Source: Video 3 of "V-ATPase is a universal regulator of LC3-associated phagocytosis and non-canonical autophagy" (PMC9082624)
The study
The authors use drugs and mutants in cultured cells to ask what part the V-ATPase, the proton pump of endosomes and lysosomes, plays in non-canonical autophagy, in which proteins of the LC3 family are attached to single-membrane compartments.

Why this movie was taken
It compares untreated cells with cells given saliphenylhalamide (SaliP, labelled SaliPhe; 2.5 µM), a V-ATPase inhibitor that blocks pumping. The cells are MCF10A human breast epithelial cells. Some form entotic cell-in-cell structures: one live cell sits inside a vacuole (the entotic vacuole) of another. All express GFP-tagged human LC3A (green), which shows where LC3 is, spread through the cell or concentrated on structures. Layout: left column control, right column SaliPhe; top row GFP-LC3, bottom row DIC of the same fields. Widefield time-lapse, one image every 10 min for 20 h; printed clock in h:min, 00:00 to 20:00. No scale bar is seen in the frames supplied.

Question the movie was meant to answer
How does the GFP-LC3 signal in and around cell-in-cell structures behave over time, and does it differ between control and SaliP-treated cells?

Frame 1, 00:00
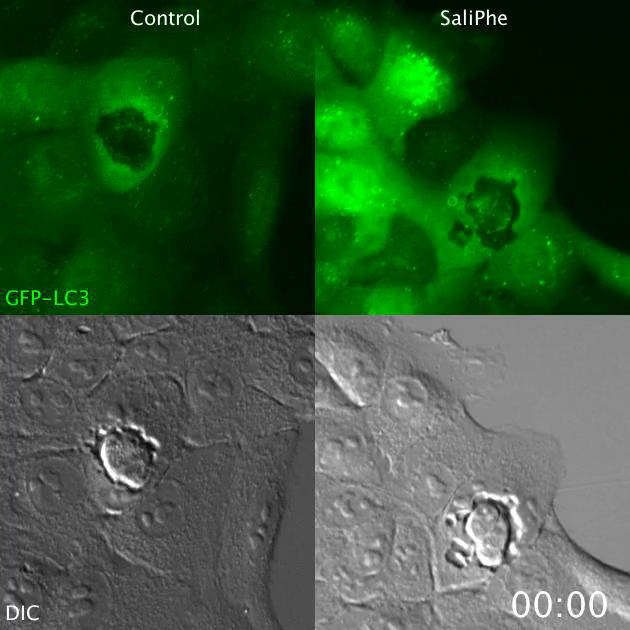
In each field, a host epithelial cell holds a neighbour it has taken in by entosis, a live-cell invasion. The inner cell sits in an entotic vacuole, a single host membrane enclosing fluid and prey. In other work on entosis, this membrane briefly acquires LC3 without an autophagosome, lysosomes then fuse with it, and the inner cell is killed and digested. The V-ATPase acidifies such compartments and, in other systems, its assembled form recruits ATG16L1, which directs LC3 onto the membrane. Blocking pumping with SaliP therefore tests whether LC3 attachment needs acidification or depends on the state of the pump itself.

At 00:00 both vacuoles appear to be before any broad LC3 conjugation. GFP-LC3 is mostly diffuse in the host cytoplasm, with scattered puncta that are probably autophagosomes or other LC3-bearing vesicles, and neither large vacuole has a distinct continuous rim. The inner cells look compact and refractile in DIC, and neither has visibly collapsed. The SaliP host also has smaller vacuoles beside the large one, and one tiny vesicle already carries an LC3 ring, so its conjugation machinery may be active there. Reporter brightness varies widely between cells, so localisation is a better guide than intensity. The time of drug addition is not given.

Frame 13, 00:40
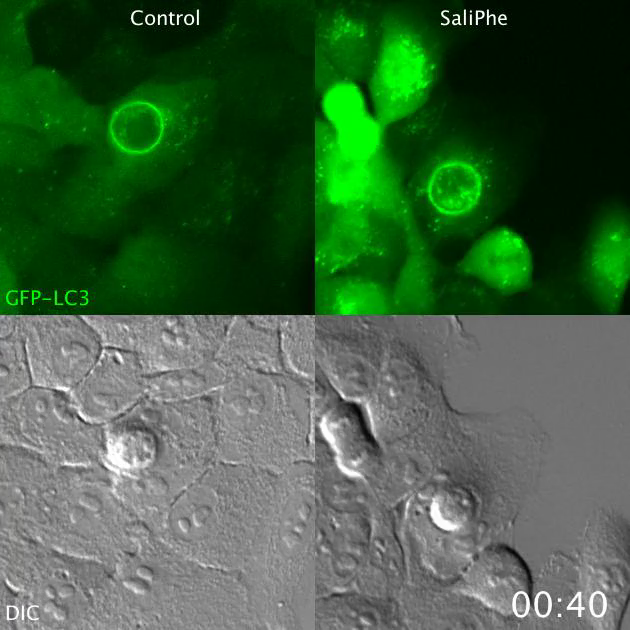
Both hosts now concentrate LC3 on the entotic vacuole: a continuous GFP-LC3 rim is absent at 00:20, present at 00:30 and about twice as bright as the nearby cytoplasm by 00:40, in control and SaliP alike. Such even coating within about 10 minutes fits direct conjugation to the existing host membrane better than piecemeal autophagosome fusion, though widefield cannot separate that membrane from the closely apposed inner-cell surface.

Smoothing comes first, since the lobed vacuoles are rounded by 00:20. Loss of fluid is not clearly earlier than LC3: the control vacuole's outline shrinks by about a third between 00:20 and 00:30, as its rim appears, and the last fluid gap in the SaliP vacuole closes in the same step. Water and membrane are probably being removed. The larger SaliP side vacuoles disappear by 00:20, by fusion or shrinkage, but small vesicles remain. Diffuse signal falls clearly only in the SaliP host, consistent with redistribution.

If SaliP is already blocking the pump, LC3 attachment does not need ongoing acidification, as expected if ATG16L1 senses pump assembly; acidification before treatment remains possible. GFP-LC3 puncta brighten within the SaliP inner cell, but neither inner cell has visibly broken down. A nearby SaliP-treated cell rounds and appears to divide.

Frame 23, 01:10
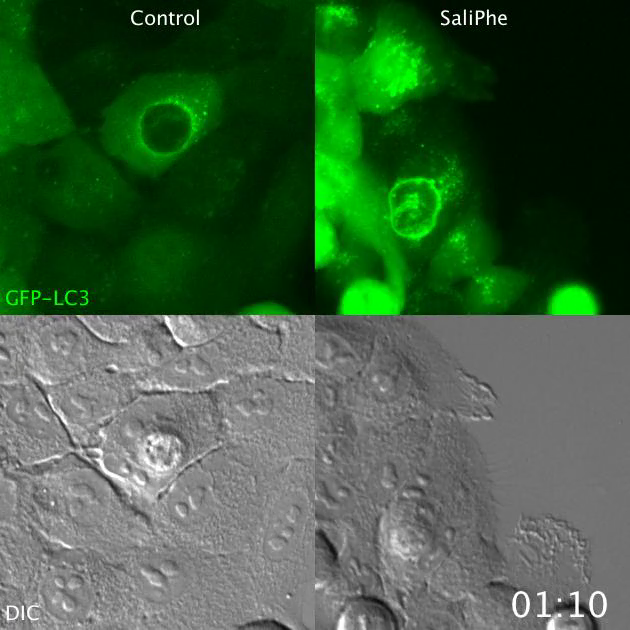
The two vacuoles now diverge. The control host starts to lose LC3 from its entotic vacuole: the rim falls from twice the cytoplasmic signal at 00:40 to about 1.4 times at 01:10, though it still runs all the way round, and puncta gather on one side. The host's diffuse GFP hardly changes, so the movie does not show whether LC3 is released to the cytosol, for example by ATG4, or leaves with turned-over membrane. In other work on MCF10A entosis, this coat is typically transient, within about an hour (PMC7822940). GFP within the control vacuole fades in step with the rim, and the inner cell turns more coarsely granular, perhaps early breakdown.

The SaliP vacuole keeps a strong, continuous LC3 rim that begins to indent by 01:10 and gains small bead-like attachments, while host puncta cluster beside it, possibly vesicles docking or budding. GFP-LC3 inside coalesces into bright clumps and strands, which could persist because the compartment is not acidic enough to quench or digest GFP. Without pumping, the membrane may mature or release LC3 more slowly, but this is one vacuole per condition.

A SaliP-treated neighbour rounds, divides by 01:00 and its daughters respread, so these cells remain viable.

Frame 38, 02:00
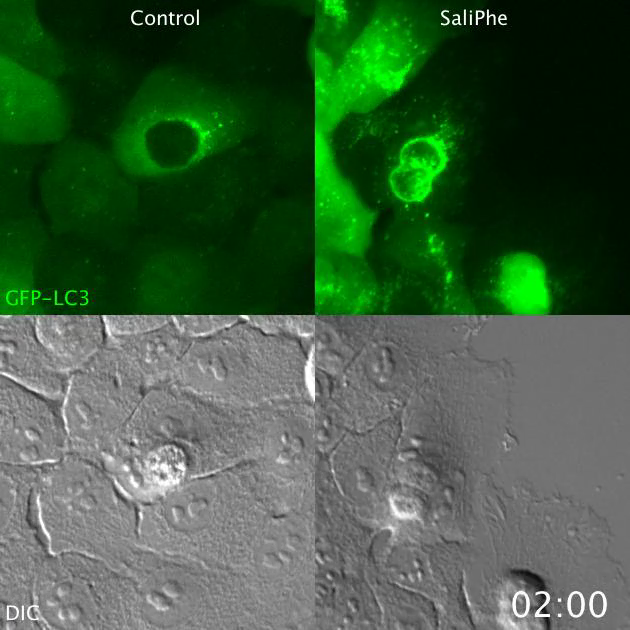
The control host clears most of the LC3 from its entotic vacuole, while the SaliP host keeps its coat even as the vacuole changes shape. By 02:00 the control rim is only about 1.2 times the cytoplasm and broken around the outline, strongest on the side facing the host's clustered puncta. GFP puncta and haze that were visible within the control vacuole at 01:00 are gone by 01:30, and the inner cell becomes more coarsely granular in DIC. Quenching or digestion in an acidifying compartment would explain this, though part of the haze was probably out-of-focus rim.

The SaliP vacuole pinches from about 01:20 into a figure-eight, its lobes still joined at 02:00. LC3 outlines both lobes and bright material lies at the waist. Host contractility, a constricting inner cell or incomplete vacuole fission could cause this; the movie cannot separate them. Persistent LC3 fits slowed release or maturation without proton pumping, or LC3 attachment that continues.

SaliP-treated neighbours still spread and advance into free space, and a rounded cell at the edge of the field narrows into two bodies at 01:40 and then stays compact, probably two sisters held together. General toxicity is therefore an unlikely explanation.

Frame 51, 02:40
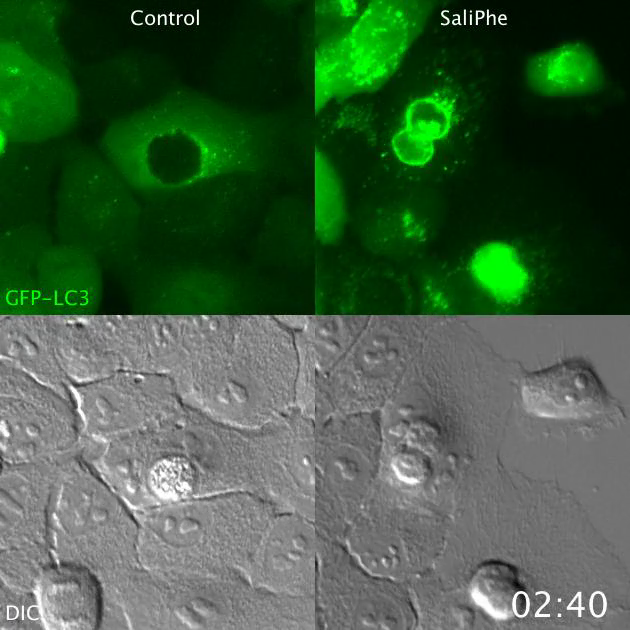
The control entotic vacuole has moved past its strongly coated stage, while the SaliP vacuole stays coated more than two hours after its rim appeared. The control rim shrinks to scattered puncta and a weak residue at the vacuole edge, and the host's clustered puncta thin out. The vacuole does not shrink as LC3 leaves; it grows slightly, by about a tenth in outline, around an inner cell of increasingly coarse texture, so LC3 loss precedes clearance of the corpse.

In the SaliP host, LC3 outlines both lobes of the rotating figure-eight, and by 02:40 the rim is nearly three times as bright as the surrounding cytoplasm, up from about twice at 00:40, mainly because the cytoplasm has dimmed. Each lobe has a more complete rim. They may be separating, but overlapping lobes would look similar. GFP inside the upper lobe gathers into a bright mass beside the waist and leaves a darker space, while the lower lobe is more evenly filled. DIC shows a vesiculated upper lobe and a smoother, rounded lower one, suggesting the inner cell is fragmenting or condensing unevenly. Persistent internal GFP fits poor acidification and digestion, though damage without full digestion is possible.

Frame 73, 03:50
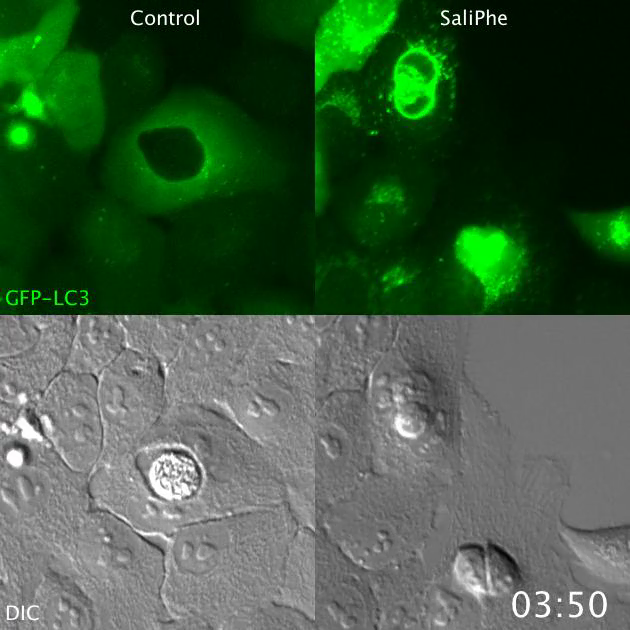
The control host has entered a post-LC3 stage in which its vacuole swells around the corpse, while the SaliP vacuole stays LC3-coated more than three hours after its rim appeared. The control outline grows by about a quarter between 02:40 and 03:50, continuing an enlargement that began before 02:00. From about 03:20 it also extends to a point, and by 03:50 DIC shows a clear gap around a still intact, coarser-grained inner cell. Digestion products may be drawing in water, or fusing host vesicles may be adding membrane and fluid. Stretching and flattening by the spreading host could also widen it. Few LC3 puncta remain at its edge.

In the SaliP host, the figure-eight rotates and then becomes more compact, so the separation I suggested at 02:40 has not happened. Signal within its outline has become brighter since the coat formed and gathers around the waist, leaving a dark space in each lobe. Simple survival of prey GFP would not brighten it; condensation, LC3 on internal membranes, or coated membrane stacked in depth could.

Nearby, the compact SaliP-treated body shows a straight boundary by 03:30-03:50, with a matching notch in its outline. It is probably the contact between the two sister cells that formed at 01:40.

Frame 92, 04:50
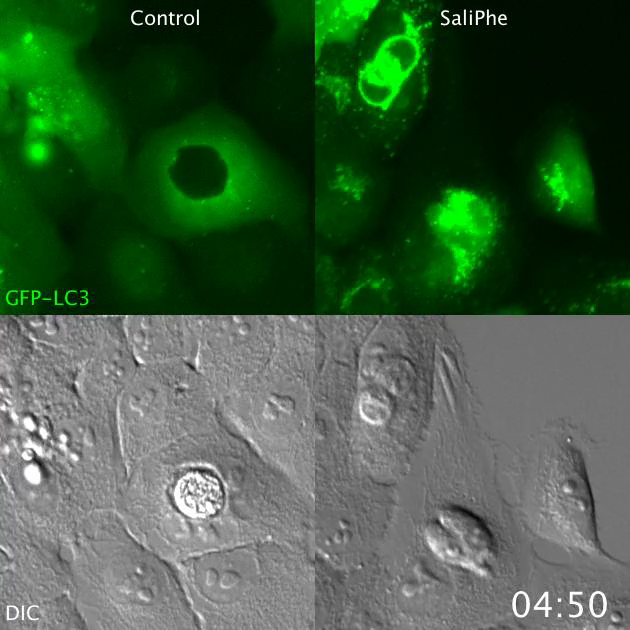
The control host restores a nearly round vacuole without recoating it with LC3. The point retracts, the fluid gap narrows and the outline shrinks by about a tenth from its peak near 04:10. The swelling was therefore temporary: the host may now be removing fluid or membrane, or relaxing a stretch that had flattened the vacuole. Digestion continues slowly if at all, since the coarse-grained corpse barely changes.

The SaliP vacuole keeps its LC3 coat beyond four hours, still as two joined lobes. It tilts and lengthens with its host, and a bright projection grows at one end, perhaps a membrane tubule or docked LC3 vesicles. GFP remains massed between two darker spaces, with no sign of clearance.

SaliP-treated neighbours hold clustered LC3 puncta, probably autophagosomes that cannot be degraded or LC3-coated endolysosomes. One migrates actively into free space. The paired sister cells stay compact while the boundary between them tilts; DIC shows separate nucleus-like bodies on its two sides, which supports two apposed cells.

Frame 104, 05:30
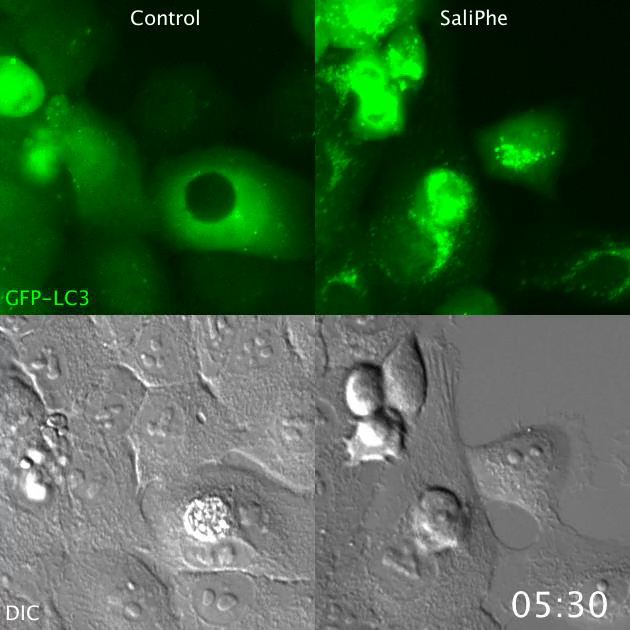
The SaliP host rounds up and divides with its entotic vacuole still inside. It pulls in its edges at 05:00 and is compact by 05:10-05:20; by 05:30, two smooth bodies lie against a third, refractile and ragged one. The figure-eight's dark spaces lie in two of these, the left smooth body and the ragged one, so both probably belong to one daughter bulging around the vacuole. The other smooth body carries many of the host's LC3 puncta and is probably its sister. A three-way division cannot be excluded, since an inner cell can disturb host cytokinesis in other work, and no chromosomes are visible. LC3 rims persist as late as 05:20, and curved remnants are visible at 05:30, but the rounded cells' thickness saturates the widefield signal and hides whether the coat is intact.

The control vacuole stays LC3-free, becoming rounder and about a fifth smaller as its fluid gap closes around the granular corpse, consistent with fluid removal and slow resorption.

The paired SaliP body loses its visible boundary without separating, probably because one sister now lies over the other. Puncta trail from it over the flat cell beneath.

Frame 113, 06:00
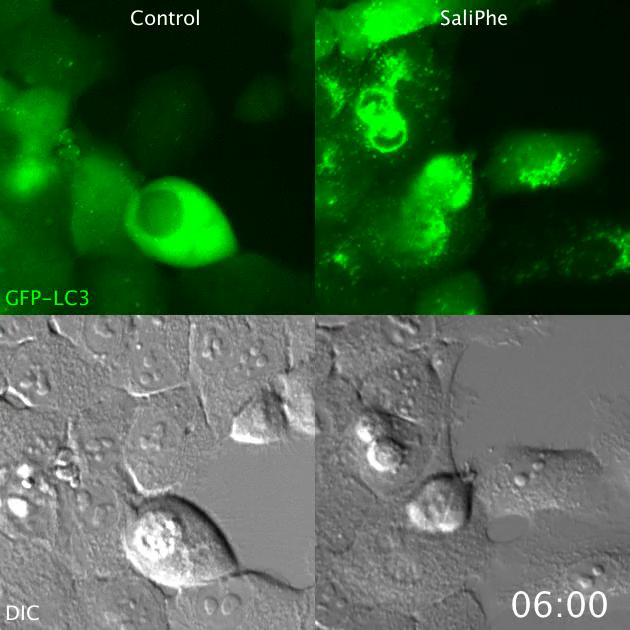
The SaliP host completes its division and the daughter that keeps the LC3-coated vacuole respreads with it intact. From 05:50 a sharp border separates this vacuole-bearing cell from a flat, nucleated sister above, and the cluster of LC3 puncta lies over the sister. The vacuole's rims are crisp again at 05:50-06:00 now that the cell is thin. The vacuole was therefore not expelled, and two resulting cells make a three-way division less likely. The coat has persisted more than five hours through mitosis, with bright GFP still massed at the waist. Division has parted the coated vacuole from many of the host's loose LC3 vesicles, so its coat does not depend on having that cluster beside it.

In the control, the cell sheet parts beside the host between 05:40 and 05:50, and the host contracts into a teardrop. Rounding for division, or recoil after contractile cells lost their adhesion, would both look like this. The host's brightening, and the haze over its vacuole, fit a thicker cell rather than new LC3: no rim returns and the granular corpse remains.

The paired SaliP body becomes more compact, with small blebs at its free edge by 06:00.

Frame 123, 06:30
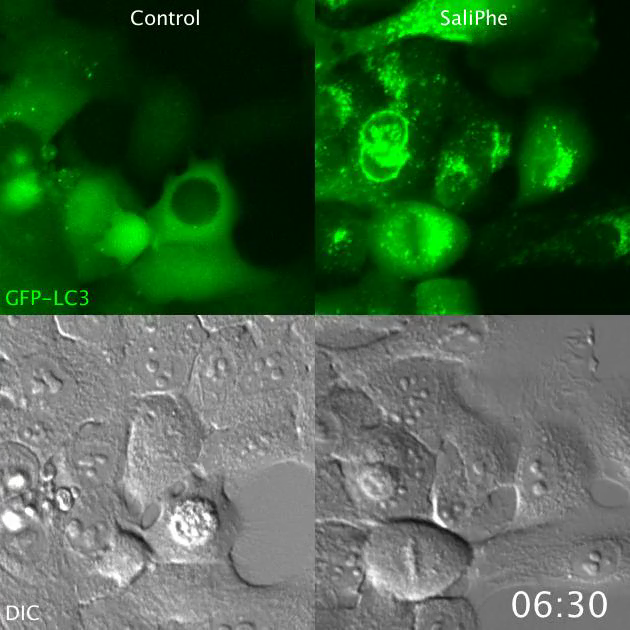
The control host divides with the corpse-bearing vacuole inside: it rounds, constricts by 06:20, and by 06:30 respreads as a vacuole-containing cell, a flat body bordering it and a small bright body alongside. Its teardrop at 06:00 was therefore probably mitotic rounding. Three bodies suggest a multipolar division, though the small one could be a cell fragment. Its thinned cytoplasm now shows the vacuole clearly: no strong LC3 rim returns, and the granular corpse remains.

The SaliP vacuole stays coated, its lobes more overlapping, and its new sister moves away with the clustered puncta. By 06:30 the vacuole's internal GFP looks mottled in the upper lobe but remains bright, so clearance is still not evident.

The paired SaliP body flattens into two adjoining cells carrying LC3 puncta, as expected of two sisters that had stayed pressed together since their division. The flat cell beneath rounds up and shows a bar that excludes GFP, probably a metaphase plate. This broad GFP-free bar differs from the thin boundary between the sisters, which did not exclude GFP as a band.

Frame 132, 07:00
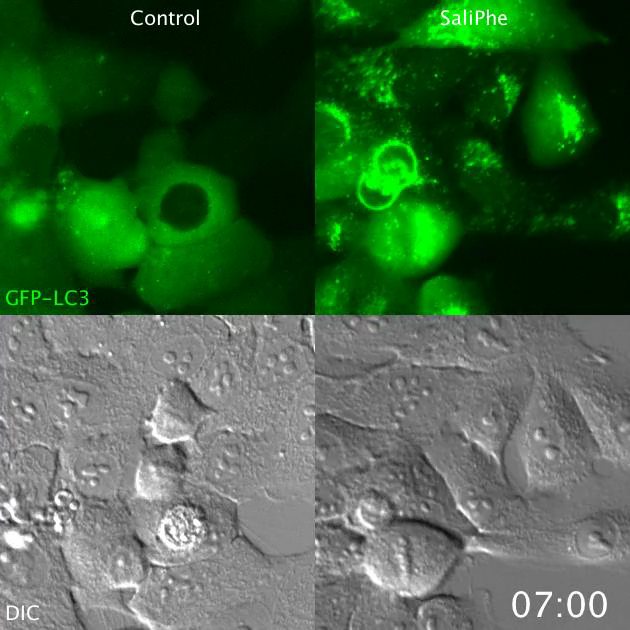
The control host finishes respreading without putting LC3 back on its entotic vacuole. It is now a flat oval cell around the granular corpse, with a clear boundary from the flat cell bordering it. The small bright body flattens and its signal merges with the adjoining GFP-positive area, so it was more likely a living daughter, or part of that neighbouring cell, than a fragment; multipolar division remains possible. Above the host, a dim neighbour rounds, shows a bar by 06:40-06:50 and is two bodies by 07:00, a division with chromosome segregation.

The SaliP vacuole keeps crisp LC3 rims on both joined lobes as it tilts within its host. The mottled GFP in the upper lobe condenses toward the waist, opening a darker space beneath the rim. The contents are probably compacting, but their brightness still argues against efficient digestion. The mitotic SaliP neighbour keeps its probable metaphase plate throughout. Its delay relative to the control cell cannot be attributed to the drug from one pair.

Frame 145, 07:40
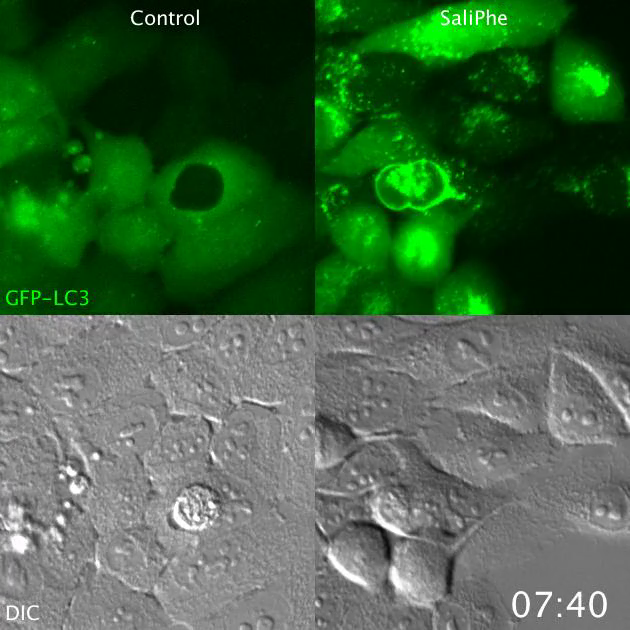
The SaliP host still keeps LC3 on its entotic vacuole, nearly seven hours after coating began, while the control vacuole stays uncoated. The SaliP lobes swing level and draw together, leaving a shallower waist by 07:40. Incomplete fission therefore looks less likely than one flexible compartment reshaped by host forces or by its contents. Bright GFP clumps now occupy much of both lobes, again with no clear loss, and the LC3-positive projection persists with puncta around it.

The SaliP mitotic neighbour completes division: its bar lasts through 07:20, disappears by 07:30, and two rounded daughters are visible at 07:40. This confirms the metaphase plate and shows that chromosome segregation and cytokinesis can proceed under the drug.

In the control, the host spreads and a narrow fluid crescent reopens beside the granular corpse, probably from stretching. The small body left by its division is now a separate cell with its own nucleus, seen from 07:10, so it was a living daughter and a three-way division is the likelier reading. The host's boundary with the cell below is no longer distinct, so overlap or failed separation is possible. The bright control neighbour also probably divides, rounding by 07:10, elongating, then becoming two bodies by 07:30.

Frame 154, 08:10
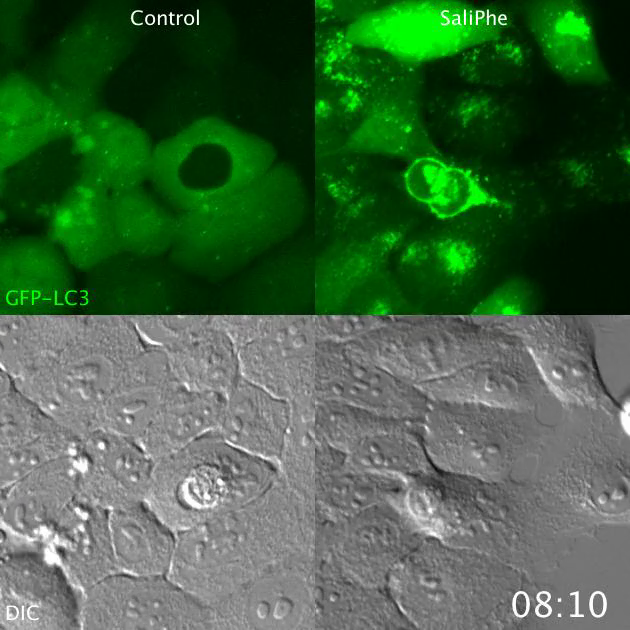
The SaliP host still keeps LC3 on its entotic vacuole, though it keeps reshaping it. The lobes rotate again and the waist that had become shallow at 07:40 deepens by 08:10, so the drawing together was temporary. GFP masses across the waist, leaving a clear dark space in one lobe. The bright area within the outline has dropped from about three quarters at 07:30 to just over half, with a smaller fall in the rim, so some content may be fading or being lost as well as redistributed; a thinner cell would also dim it. The LC3-positive projection stretches into a tapered tail trailing puncta, perhaps a membrane tubule or a file of vesicles pulled along microtubules.

The two SaliP daughters flatten quickly after division, mostly by 08:00. Their hazy signal resolves into clustered puncta, probably vesicles regathering near the nucleus as the cells thin.

The control host pulls into a compact, angular cell with a sharp border against the cell below, making failed separation less likely than the overlap I suggested at 07:40. Its vacuole remains LC3-free and the granular corpse, with its fluid crescent, persists.

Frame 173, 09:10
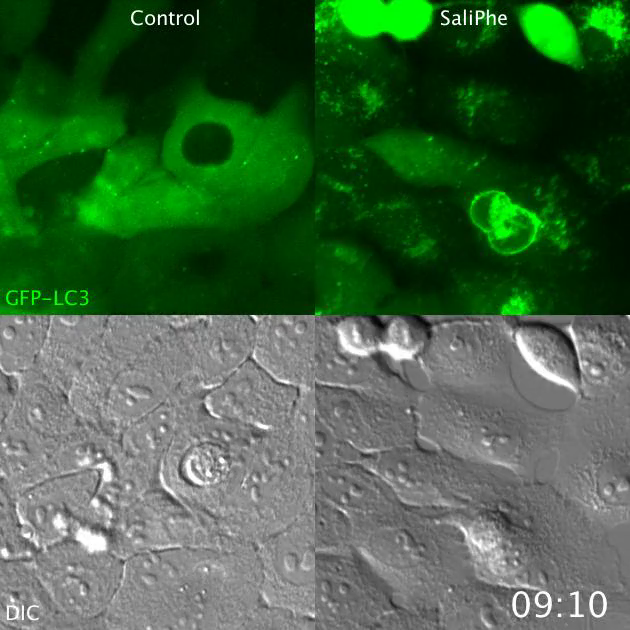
The SaliP host breaks up or disperses the LC3-positive tail of its entotic vacuole but leaves the main coat in place. The tail is thin and continuous until about 08:30, then shortens into a branched cluster. By 09:10 only loose puncta remain beside the vacuole, as if a membrane tubule had fragmented or docked vesicles had spread out. If tubules are being shed, they remove too little to dim the rim, now more than eight hours old. The vacuole rotates as it travels with its host. GFP stays massed across the waist between two darker spaces, which still argues against efficient digestion.

A bright SaliP-treated neighbour rounds by 09:00 and cleaves into two bodies by 09:10, so division still proceeds under the drug.

The control host spreads and its sharp border with the cell below fades again, supporting overlapping edges. Its vacuole becomes rounder but hardly shrinks, and the granular corpse persists without a new LC3 rim.

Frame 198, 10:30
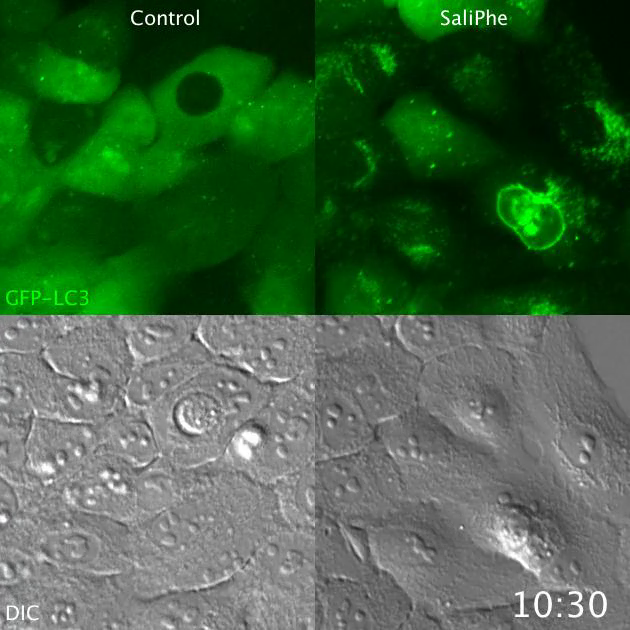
The SaliP host keeps LC3 on its entotic vacuole ten hours after coating began, while the control host, though reshaped, never recoats its own. SaliP rims stay crisp as the lobes turn within the host and the waist becomes broader. Internal GFP clumps persist, with fainter signal now spread through the lower lobe, so contents are moving rather than being cleared. Host puncta bunch against the waist by 10:30, perhaps LC3-bearing vesicles drawn there on microtubules; no fusion is visible.

A SaliP-treated neighbour rounds by 09:20, becomes two bodies by 09:30 and at least one flattens by 09:50, probably another division. A nearby cell with diffuse LC3 gains brighter puncta, fitting autophagosomes or LC3-coated endolysosomes accumulating when degradation is blocked.

The control host elongates, and by 09:50 a sharp border separates it from its lower-left neighbour, again supporting overlap over failed separation. Its vacuole shrinks only slightly around the granular corpse, so resorption is slow.

